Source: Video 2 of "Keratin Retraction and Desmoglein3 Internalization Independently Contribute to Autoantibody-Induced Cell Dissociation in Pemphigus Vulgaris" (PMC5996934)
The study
The authors use cultured human keratinocytes to study pemphigus vulgaris, a blistering disease caused by autoantibodies against the desmosomal adhesion molecules desmoglein (Dsg) 1 and Dsg3. They follow Dsg3 and the keratin filament network in living cells and ask how the two relate to each other and to cell-cell adhesion.

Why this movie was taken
HaCaT cells stably expressing keratin 5 (CK5)-YFP were transfected with mouse Dsg3-mCherry. They received D4476, an inhibitor of casein kinase 1 (a kinase linked by earlier work to keratin organisation), for 60 min, then patient antibodies (PV2-IgG) for 180 min; the label in the frame gives the treatment. Green is taken to be CK5-YFP and red Dsg3-mCherry; the caption does not state the colours. Not every cell shows red, as expected after transient transfection. Single panel, confocal z-stacks, one frame every 2 min, printed clock 0 to 240 min. No scale bar; how the stacks were projected for the movie is not stated.

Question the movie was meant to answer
How are keratin and Dsg3 distributed over time under the inhibitor alone, and after the antibodies are added?

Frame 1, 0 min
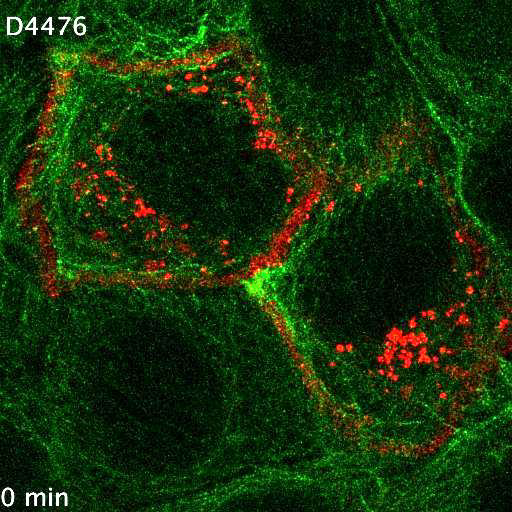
These keratinocytes form a sheet held together by desmosomes. Dsg3 reaches across the gap to desmosomal cadherins on the neighbouring cell, while inside the cell plakoglobin, plakophilins and desmoplakin couple its tail to keratin filaments, so that mechanical load passes from cell to cell. Pemphigus antibodies bind the outer part of Dsg; in other work, Dsg3 then clusters and is depleted from the membrane [PMC3513318] while keratin retracts from the border [PMC5868517]. The experiment first asks whether blocking casein kinase 1, which the scaffold FAM83H recruits to keratin filaments, alters the network. In ameloblastoma cells, D4476 alone disorganised keratin and hindered its extension to the contacts within an hour [PMC4879633], so the baseline hour may not be neutral. It then asks how both partners respond to antibody.

At the start of D4476, with no antibody present, contacts look intact. Two adjoining cells express Dsg3-mCherry, which lines their borders almost continuously and is strong along part of their shared contact, where both can contribute labelled protein. CK5-YFP filaments run as bundles beside these borders and converge densely at the corner where the two cells meet a third, probably a strongly anchored site. Keratin skirts the dark nuclei. Much Dsg3 also sits in puncta around the nuclei, probably secretory or endolysosomal vesicles enlarged by overexpression; this pool predates the antibody, so later puncta alone cannot prove antibody-driven uptake.

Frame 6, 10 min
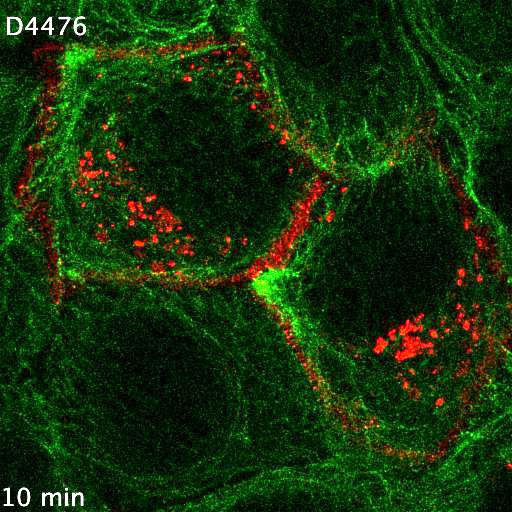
Ten minutes of casein kinase 1 inhibition leave the junctions in place while the vesicles inside keep moving. Dsg3-mCherry still lines the borders of both expressing cells without obvious gaps, and its dense band along their shared contact persists, as expected if most of this pool is held by desmosomal partners or replaced as fast as it leaves.

The intracellular Dsg3 puncta, by contrast, rearrange within two minutes, too fast to follow one by one. This suggests motile vesicles, probably carried on microtubules, yet they stay grouped: the second cell keeps its compact cluster beside the nucleus, perhaps around the centrosome and Golgi.

CK5-YFP bundles remain anchored at the three-cell corner. Keratin becomes clearer at the first cell's far upper corner and along the second cell's upper border. That could be early bundling under D4476, but a small focus shift could also explain it, so a drug effect is unproven. No keratin retraction is visible.

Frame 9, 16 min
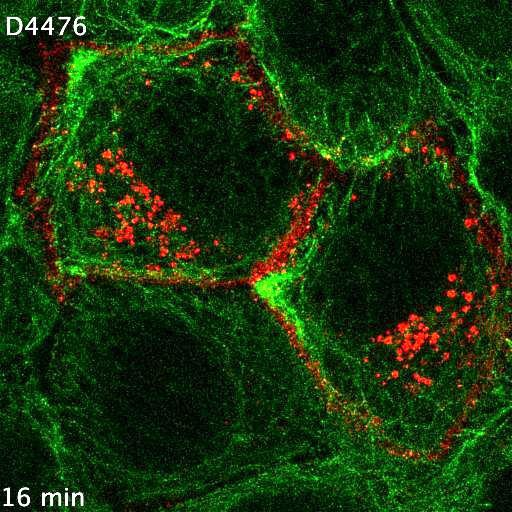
Under D4476 the cells keep their contacts while Dsg3-carrying vesicles range widely between the perinuclear pool and the cell edge. In the second cell, vesicles string out along the side of the nucleus, and some appear beneath the upper border, where there were almost none at 10 min. By 16 min several sit near that border's outer corner. They may be delivering Dsg3, returning it from the membrane or passing through; single vesicles cannot be followed at 2-min sampling. The cluster beside the nucleus loosens slightly but stays in place, which fits a central sorting hub that exchanges vesicles with the periphery.

Dsg3-mCherry still lines the borders, so this traffic does not visibly drain the junctional pool. CK5-YFP remains dense at the three-cell corner and at the first cell's far upper corner. That persistence makes a brief focus shift less likely for the latter, although a link to D4476 remains unproven. Keratin still reaches the borders, with no sign of retraction.

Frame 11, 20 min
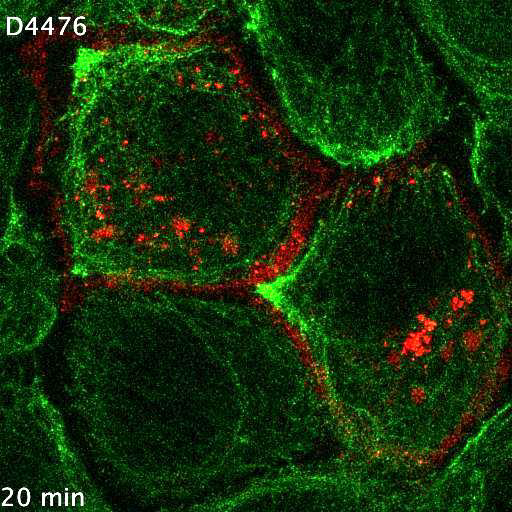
The cells' keratin cages now appear at a different level, probably nearer the top, rather than having retracted. From 16 to 18 min only vesicles rearrange. By 20 min, however, expressing and non-expressing cells alike show keratin drawn in from their edges with dark gaps between them, while a fine CK5-YFP mesh and scattered Dsg3 puncta replace much of the first cell's clear nuclear area. So sudden and shared a change fits a focus shift better than junction loss; rapid contraction of the whole sheet is possible but less likely.

The thinned puncta in the first cell therefore do not show that vesicles were consumed, and the second cell keeps its cluster. Dsg3-mCherry still lines the borders, including the shared contact, though as a broader, more diffuse band. CK5-YFP stays dense at the three-cell corner and the first cell's far upper corner, suggesting anchorages that extend through the cells' height. Whether the keratin-free margin persists will help separate real retraction from focus.

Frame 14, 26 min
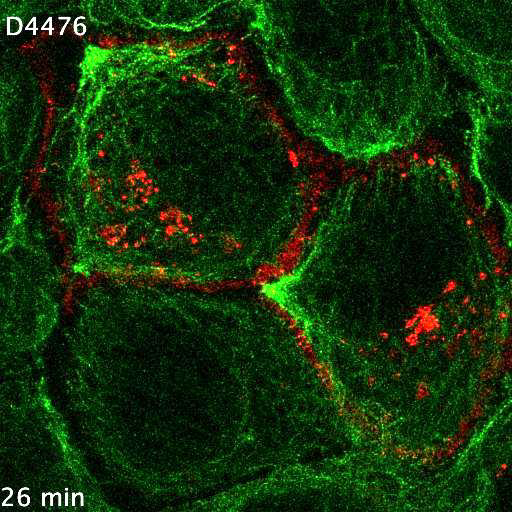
The second cell's Dsg3 vesicle pool stays dynamic but returns to the same place. The compact cluster beside its nucleus stretches into a streak along the nuclear edge by 22 min, loosens at 24 min and is compact again at 26 min. This fits vesicles shuttling on microtubules around a central sorting hub, although the tracks are unlabelled. In the first cell, scattered puncta gather into a few tight groups by 26 min, perhaps also at sorting compartments.

The keratin-free margins persist, so they are not a one-frame flicker, but a sustained focus shift still explains their sudden onset in all cells. Keratin has not simply let go: in the second cell, fine CK5-YFP strands still run toward its upper border, and the three-cell corner remains dense. At the first cell's far upper corner, bundles fan out more distinctly, which suggests bundling, though D4476's role remains unproven. Dsg3-mCherry still lines the contacts, so the altered keratin view comes without visible Dsg3 loss.

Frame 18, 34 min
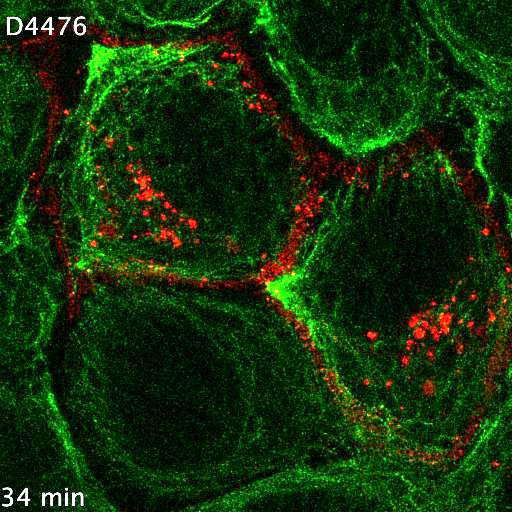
In the second cell, Dsg3 vesicles now spread out from their perinuclear hub. The cluster stays compact through 30 min, branches at 32 min and by 34 min separates into distinct round puncta, still grouped beside the nucleus. These are probably endosomes or Golgi-derived carriers moving apart on microtubules, although slightly sharper focus could also help resolve them.

The first cell's tight groups loosen by 30 min, then re-form as a band along the nuclear edge, so those groupings were transient. By 34 min more puncta also lie near its upper right border and the shared contact. This could be delivery, uptake or passing traffic; no antibody is present, so it is not an antibody response.

The CK5-YFP network barely changes: fine strands still run toward the second cell's upper border, and the anchored corners stay dense. The keratin-free margins neither close nor visibly widen, which argues against progressive retraction under D4476. Dsg3-mCherry still lines the contacts.

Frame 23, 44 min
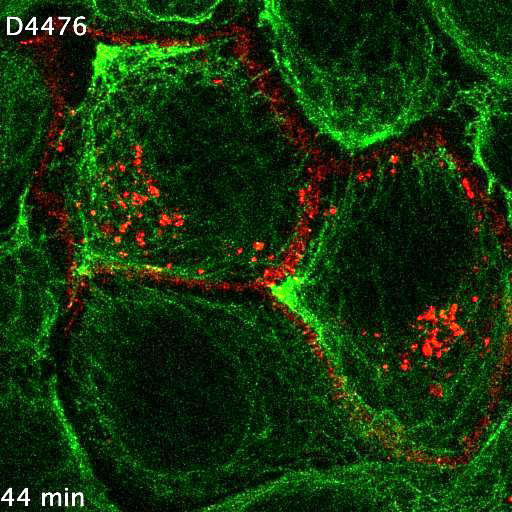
Under D4476, the second cell keeps a Dsg3 vesicle population beneath its upper border while its perinuclear hub remains stocked. From 36 min, puncta lie along this border. By 38 min they form a row, and several remain at 44 min, including an elongated one at the outer corner. Vesicles probably dwell or pass one another in the cortex here, but the frames cannot tell delivery from uptake. The hub splits at 40 min and regroups by 42 min, consistent with continued exchange.

In the first cell, the nuclear-edge band breaks up by 40 min and is scattered by 44 min. Puncta along its upper right border, present through 42 min, have mostly gone, whereas a few now sit near the three-cell corner.

At 44 min, short CK5-YFP strands cross the first cell's upper right margin into the Dsg3-lined border. The margin is therefore not keratin-free throughout, which further weakens the case for retraction. Dsg3-mCherry still lines the contacts, and the keratin anchorages persist.

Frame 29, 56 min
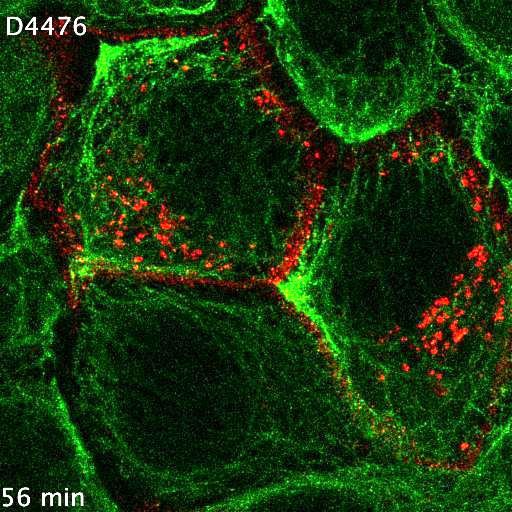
Under D4476, both expressing cells spread Dsg3 vesicles further toward their edges, after the quieter traffic seen since 20 min. In the second cell, puncta collect along the outer side of the nucleus by 50 min and form larger groups there by 52 min. By 56 min they nearly link the enlarged perinuclear group to the upper outer border, and the upper part of the cell holds as many puncta as it did just before 20 min. Such a trail suggests transport along a shared set of microtubules, although its net direction is unknown. The perinuclear group is not depleted, so vesicles may also be entering the imaged plane.

In the first cell, puncta cluster at the upper right border by 50 min, spread along it, then cluster again at 56 min, while others extend toward the three-cell corner.

CK5-YFP bundles now run more distinctly beside the shared contact and toward the second cell's upper border. This argues against progressive retraction, but mild bundling and focus remain hard to separate. Dsg3-mCherry still lines the contacts, though the second cell's lower outer border looks patchier. Since no antibody is present, even extensive peripheral puncta belong to the baseline.

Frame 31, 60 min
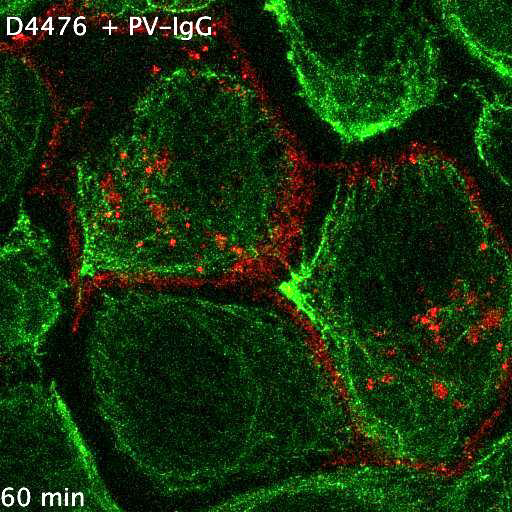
The cells have just received PV-IgG, but their abrupt new appearance is probably not yet an antibody response. Up to 58 min they continue baseline traffic: vesicles at the first cell's upper right border spread along it, and the second cell's perinuclear group tightens.

By 60 min CK5-YFP margins look much wider, including around cells without Dsg3-mCherry, while fine keratin mesh covers more of the first cell's nuclear area and puncta thin out in both expressing cells. As at 20 min, this fits a higher optical plane, probably caused by handling during antibody addition. Rapid signalling and contraction remain possible, but keratin retraction elsewhere generally develops more slowly.

Dsg3-mCherry still outlines the cells, with a broader band at the shared contact, perhaps membrane seen obliquely rather than early clustering; along the first cell's lower border it is as strong as at the start, so an hour of D4476 and imaging has not drained this junction. Keratin stays dense at the three-cell corner but disappears from the first cell's far upper corner, so my earlier suggestion that this second anchorage spans the cell's height now looks doubtful. Because the plane differs from the preceding frames, this single frame is a poor antibody baseline.

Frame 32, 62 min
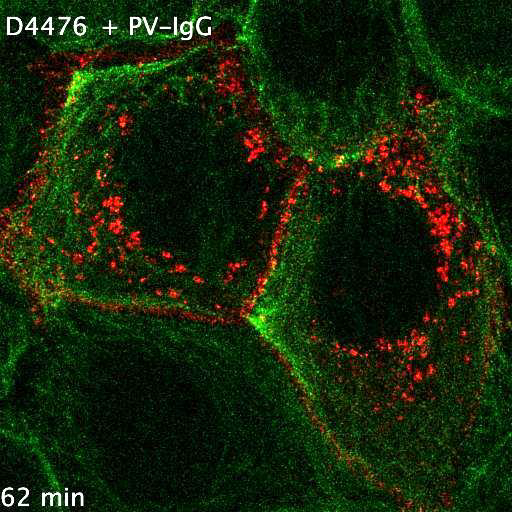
The cells' keratin networks still reach their junctions two minutes into PV-IgG, so the wide margins at 60 min were not lasting retraction. CK5-YFP now fills the periphery of expressing and non-expressing cells alike, their nuclei are dark again, and dense keratin reappears at the first cell's far upper corner. Regrowing whole networks within two minutes is implausible. The whole sheet has also jumped sideways, a sign that the dish was moved during antibody addition, so a lower optical plane through broader parts of the cells fits better, and the dimmer CK5-YFP cannot be read as keratin loss. That corner is therefore still anchored, probably only at lower levels.

Dsg3-mCherry forms a narrow, slightly beaded line along the shared contact, as expected where the membranes stand upright, so neither the narrowing nor the beading shows antibody-induced loss or clustering. Abundant puncta ring the second cell's nucleus and crowd its upper outer side, where there are nearly twice as many as in any frame before antibody. Rapid uptake could contribute, but a plane this low was not sampled before, and the level most likely explains the excess. If this plane holds, 62 min could serve as the antibody baseline.

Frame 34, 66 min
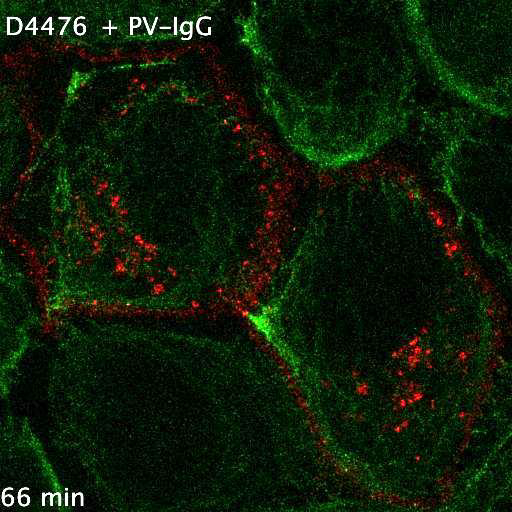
Six minutes into PV-IgG, the cells show no change that can safely be called an antibody response. Up to 64 min the junctions hold: keratin still reaches the borders and Dsg3-mCherry keeps its narrow line at the shared contact. Only vesicles rearrange, gathering in the first cell's upper right flank and stretching into short streaks above the second cell's nucleus, probably carriers in transit.

By 66 min all cells show dark, keratin-poor margins, the shared-contact Dsg3 becomes a broad speckled band, and puncta thin sharply. All cells met the antibody, so a shared change alone cannot exclude real retraction. But the abruptness, together with fine CK5-YFP mesh over the first cell's nuclear area, favours another higher optical plane, with membrane probably seen obliquely. The three-cell corner stays densely anchored, and some keratin persists at the first cell's far upper corner.

The plane I hoped would make 62 min a baseline did not hold, so the thinned puncta and wider margins should not be read as Dsg3 depletion or keratin retraction.

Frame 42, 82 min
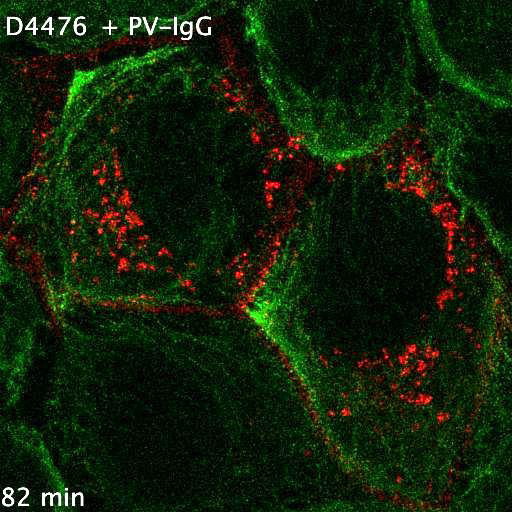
Over these 16 min with PV-IgG, both expressing cells fill with Dsg3-carrying vesicles, but their junctions do not come apart. In the first cell, puncta gather beside the nucleus from 74 min, and others collect in its upper right flank and next to the shared contact. In the second cell, they build up beneath the upper outer border and by 82 min run as a chain along the nucleus, while its perinuclear hub stays stocked.

Antibody-driven uptake of Dsg3 would look like this and fits the gradual rise. However, a slow drift back to a lower plane would also explain the darker nuclei, the narrower Dsg3 band at the shared contact and a vesicle pattern close to that at 62 min.

CK5-YFP bundles thicken and fan out from the first cell's far upper corner, and filaments again run close to the shared contact in the second cell. Keratin is therefore not retracting progressively. Dsg3-mCherry still outlines the cells, though it is fainter along the first cell's upper border, which may be early loss or focus.

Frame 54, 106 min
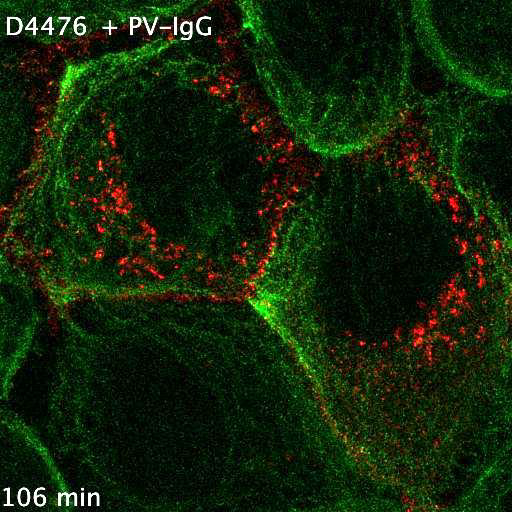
Forty-six minutes into PV-IgG, both expressing cells redistribute their Dsg3 vesicles while keratin holds its anchorages. In the second cell, the chain along the nucleus lengthens downward through 90 min and breaks up by 94 min, as the perinuclear hub shifts to the nucleus's lower outer edge and stays there. In the first cell, vesicles beside the nucleus spread along its lower edge toward the three-cell corner. Uptake may feed these pools, but their abundance does not clearly exceed the busiest baseline.

At the membrane, the lower shared contact resolves into a beaded Dsg3-mCherry line, while its upper part stays broad and speckled. Fine Dsg3 speckle also builds over the second cell's lower cytoplasm from about 90 min, as its lower outer border loses its line. Antibody-induced clustering and junctional loss could produce this, but so could upper membrane entering the plane as that thin region tilts or flattens.

CK5-YFP still converges on the three-cell corner and runs beside the shared contact, so any Dsg3 change here comes without clear keratin retraction.

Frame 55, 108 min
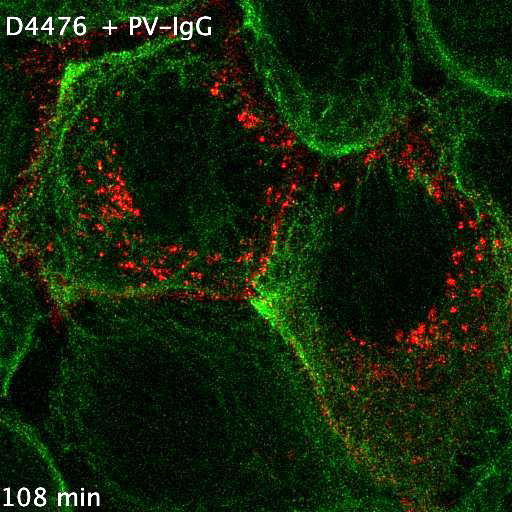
Forty-eight minutes into PV-IgG, vesicles regroup within both expressing cells while the junctions and keratin hold steady. In the first cell, the nuclear-side group compacts and the chain linking it to the vesicles below breaks, while puncta in the upper right flank gather into one tight clump. In the second cell, the hub tightens at the nucleus's lower outer edge, and a few puncta appear beneath the upper border and near the shared contact. Vesicles probably cluster and disperse on microtubules here, much as they did before antibody, so these shifts do not themselves show uptake.

The lower shared contact now looks smoother and more continuous, so the beading at 106 min was at least partly transient and is weak evidence for stable antibody-induced Dsg3 clusters. The speckle over the second cell's lower cytoplasm persists, its origin still unresolved. CK5-YFP remains dense at the three-cell corner, and fine strands reach toward the second cell's upper border, with no new retraction.

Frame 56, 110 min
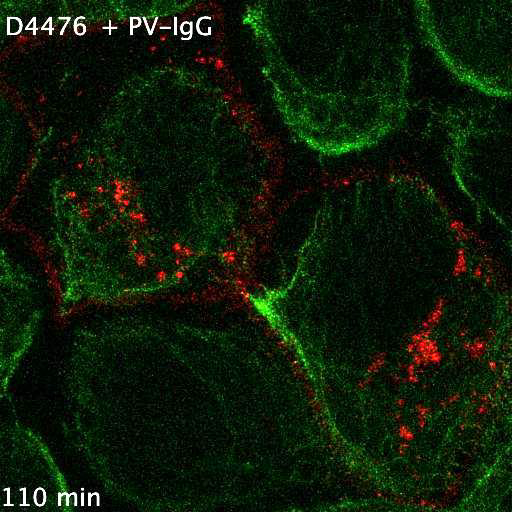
Fifty minutes into PV-IgG, the cells' keratin abruptly appears withdrawn from their borders, but probably because a higher level is now in view, as at 20, 60 and 66 min. Within two minutes, dark margins widen around expressing and non-expressing cells, CK5-YFP vanishes from the first cell's far upper corner, and faint mesh covers its nuclear area. The second cell's keratin now curves from the still-dense three-cell corner as a strand separated by a dark gap from the broad, speckled Dsg3 at the shared contact. Real retraction could look like this, so only a gap that persists when the lower level returns would count.

The first cell's thinned vesicles therefore do not indicate loss. In the second cell, the fine Dsg3 speckle gives way to discrete clusters around the hub and below it, and Dsg3 lines its lower border again. That corrects my earlier reading: the speckle was more likely lower-surface membrane than upper membrane, and the border had not truly lost Dsg3.

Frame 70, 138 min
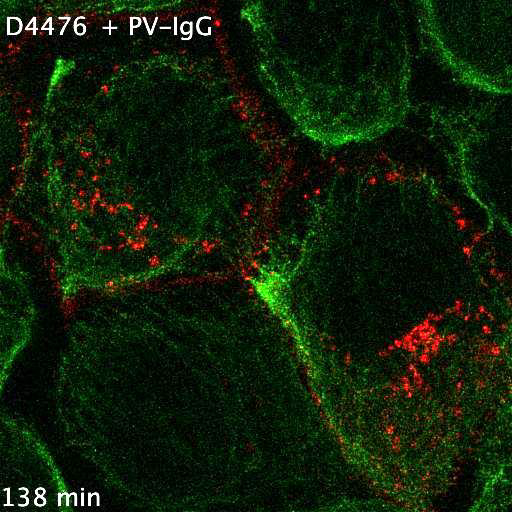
Seventy-eight minutes into PV-IgG, the second cell's keratin is again reaching toward its shared contact, but a keratin-free gap is opening at its opposite end. The gap at the shared contact seen at 110 min did not pass my test for lasting retraction. It stays open through about 128 min. By 134 min fine CK5-YFP filaments splay from the three-cell corner into it, and the strand bounding it fades by 138 min. Meanwhile keratin at the first cell's far upper corner returns gradually from about 120 min. A slow drift to a lower level explains both, though local filament growth is possible.

Between the second cell's lower outer flank and the keratin of the cell beyond, a small dark wedge becomes distinct by 130 min and is larger at 138 min, with little Dsg3 in it. Here the drift that refills other margins does not help, so local withdrawal or separation is possible, although part of the wedge also moves into view.

Dsg3 speckle returns over the second cell's lower cytoplasm from 128 min, fitting lower-surface membrane, although antibody-driven clusters may contribute. Its hub stretches, then settles against the nucleus. In the first cell, puncta crowd the upper right flank and shared contact by 134 min but thin by 138 min, suggesting passing traffic. Dsg3-mCherry still lines the borders, narrowly where the first cell meets the non-expressing cell below.

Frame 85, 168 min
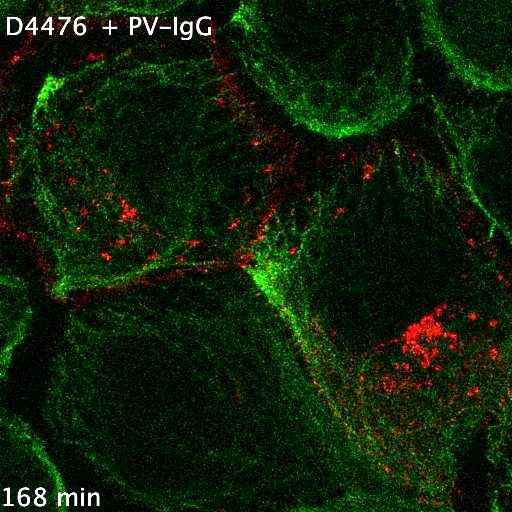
By 108 min of PV-IgG the cells keep, and in places display more clearly, keratin that reaches toward their junctions, yet the gap at the second cell's lower outer flank keeps opening. In the second cell, fine CK5-YFP filaments still splay from the three-cell corner toward the shared contact, and radial strands beneath its upper border grow clearer from about 158 min. Similar short strands appear in the first cell's right flank by 164 min, and both its anchored corners stay dense. Filament growth or a slow focus drift could explain this; sheet-wide progressive retraction does not fit. By contrast, the wedge at the lower outer flank grows steadily to about three times its size at 138-140 min, stays nearly free of keratin and Dsg3, and ends in a bristly keratin edge. This looks like local withdrawal or partial separation, though drift of the sheet brings some of it into view and nothing here proves that antibody caused it.

Dsg3 vesicles diverge between the two cells. The first cell's nuclear-side band lasts through 158 min, then thins to scattered puncta and one clump. The second cell's outer-border puncta also fade, while its hub stays large and compact. Inward transport or degradation could contribute, but vesicles leaving the plane could too.

Dsg3-mCherry persists at the contacts, though the upper shared contact remains broad and faint. The speckle in the second cell's lower cytoplasm also persists, its origin unresolved.

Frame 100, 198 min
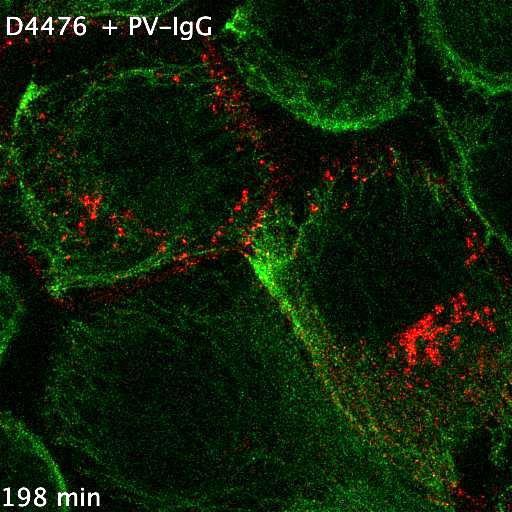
By 138 min of PV-IgG, both expressing cells redistribute their Dsg3 vesicles outward again, while keratin keeps its anchorages and junctional Dsg3 weakens. In the second cell, puncta return along the outer border from 178 min and spread beneath the upper border by 184 min. The hub stays compact until about 188 min, then extends along the nuclear edge toward the outer border, probably on microtubules. The fading of outer-border puncta that I noted at 168 min was therefore not lasting loss. In the first cell, puncta gather beside the shared contact by 184 min and the nuclear-side group re-forms by 192 min. Because the keratin view stays fairly constant, focus is a weaker explanation than before, but uptake and delivery remain indistinguishable.

CK5-YFP still splays from the three-cell corner, and short strands persist beneath the second cell's upper border. The first cell's far upper corner shifts gradually outward with its adjoining keratin, opposite to retraction, probably through cell spreading. The gap at the second cell's lower outer flank stays open and dark.

Dsg3-mCherry still marks the contacts, but patchily along the upper shared contact, and where the first cell meets the non-expressing cell below it has fallen to about half its strength at 64 min. It has faded more than CK5-YFP over the same period, so depletion becomes plausible, with bleaching and viewing level still able to contribute.

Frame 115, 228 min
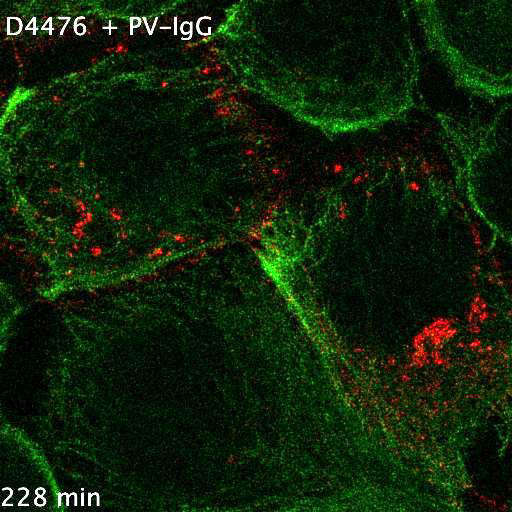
By 168 min of PV-IgG, the cells still hold keratin at their anchorages and have not gone into sheet-wide retraction. At 202-204 min, CK5-YFP margins widen in all cells and the splay at the three-cell corner vanishes, but both recover by 206 min, so another brief shift to a higher level fits best. At that level Dsg3-mCherry still outlines both expressing cells. Afterwards the second cell's filaments spread from the corner toward the shared contact as before, and the first cell's far upper corner keeps moving outward, supporting spreading or tissue drift over collapse. The exception is the second cell's lower outer flank, where the gap is back at its former size by 206 min and is larger by 228 min, so it outlasts these changes of level.

In the second cell, the Dsg3 hub repeatedly extends toward the outer border; by 228 min it is a compact cap on the nucleus with a separate outer group, probably vesicles exchanging along microtubules. Puncta beside the lower shared contact have thinned, and Dsg3 there looks fainter and patchier. Dsg3 where the first cell meets the non-expressing cell below also stays near half its early-antibody level. Antibody-driven depletion is possible, but focus, bleaching and expression differences prevent a firm conclusion. Wide margins around the non-expressing neighbour above persist.

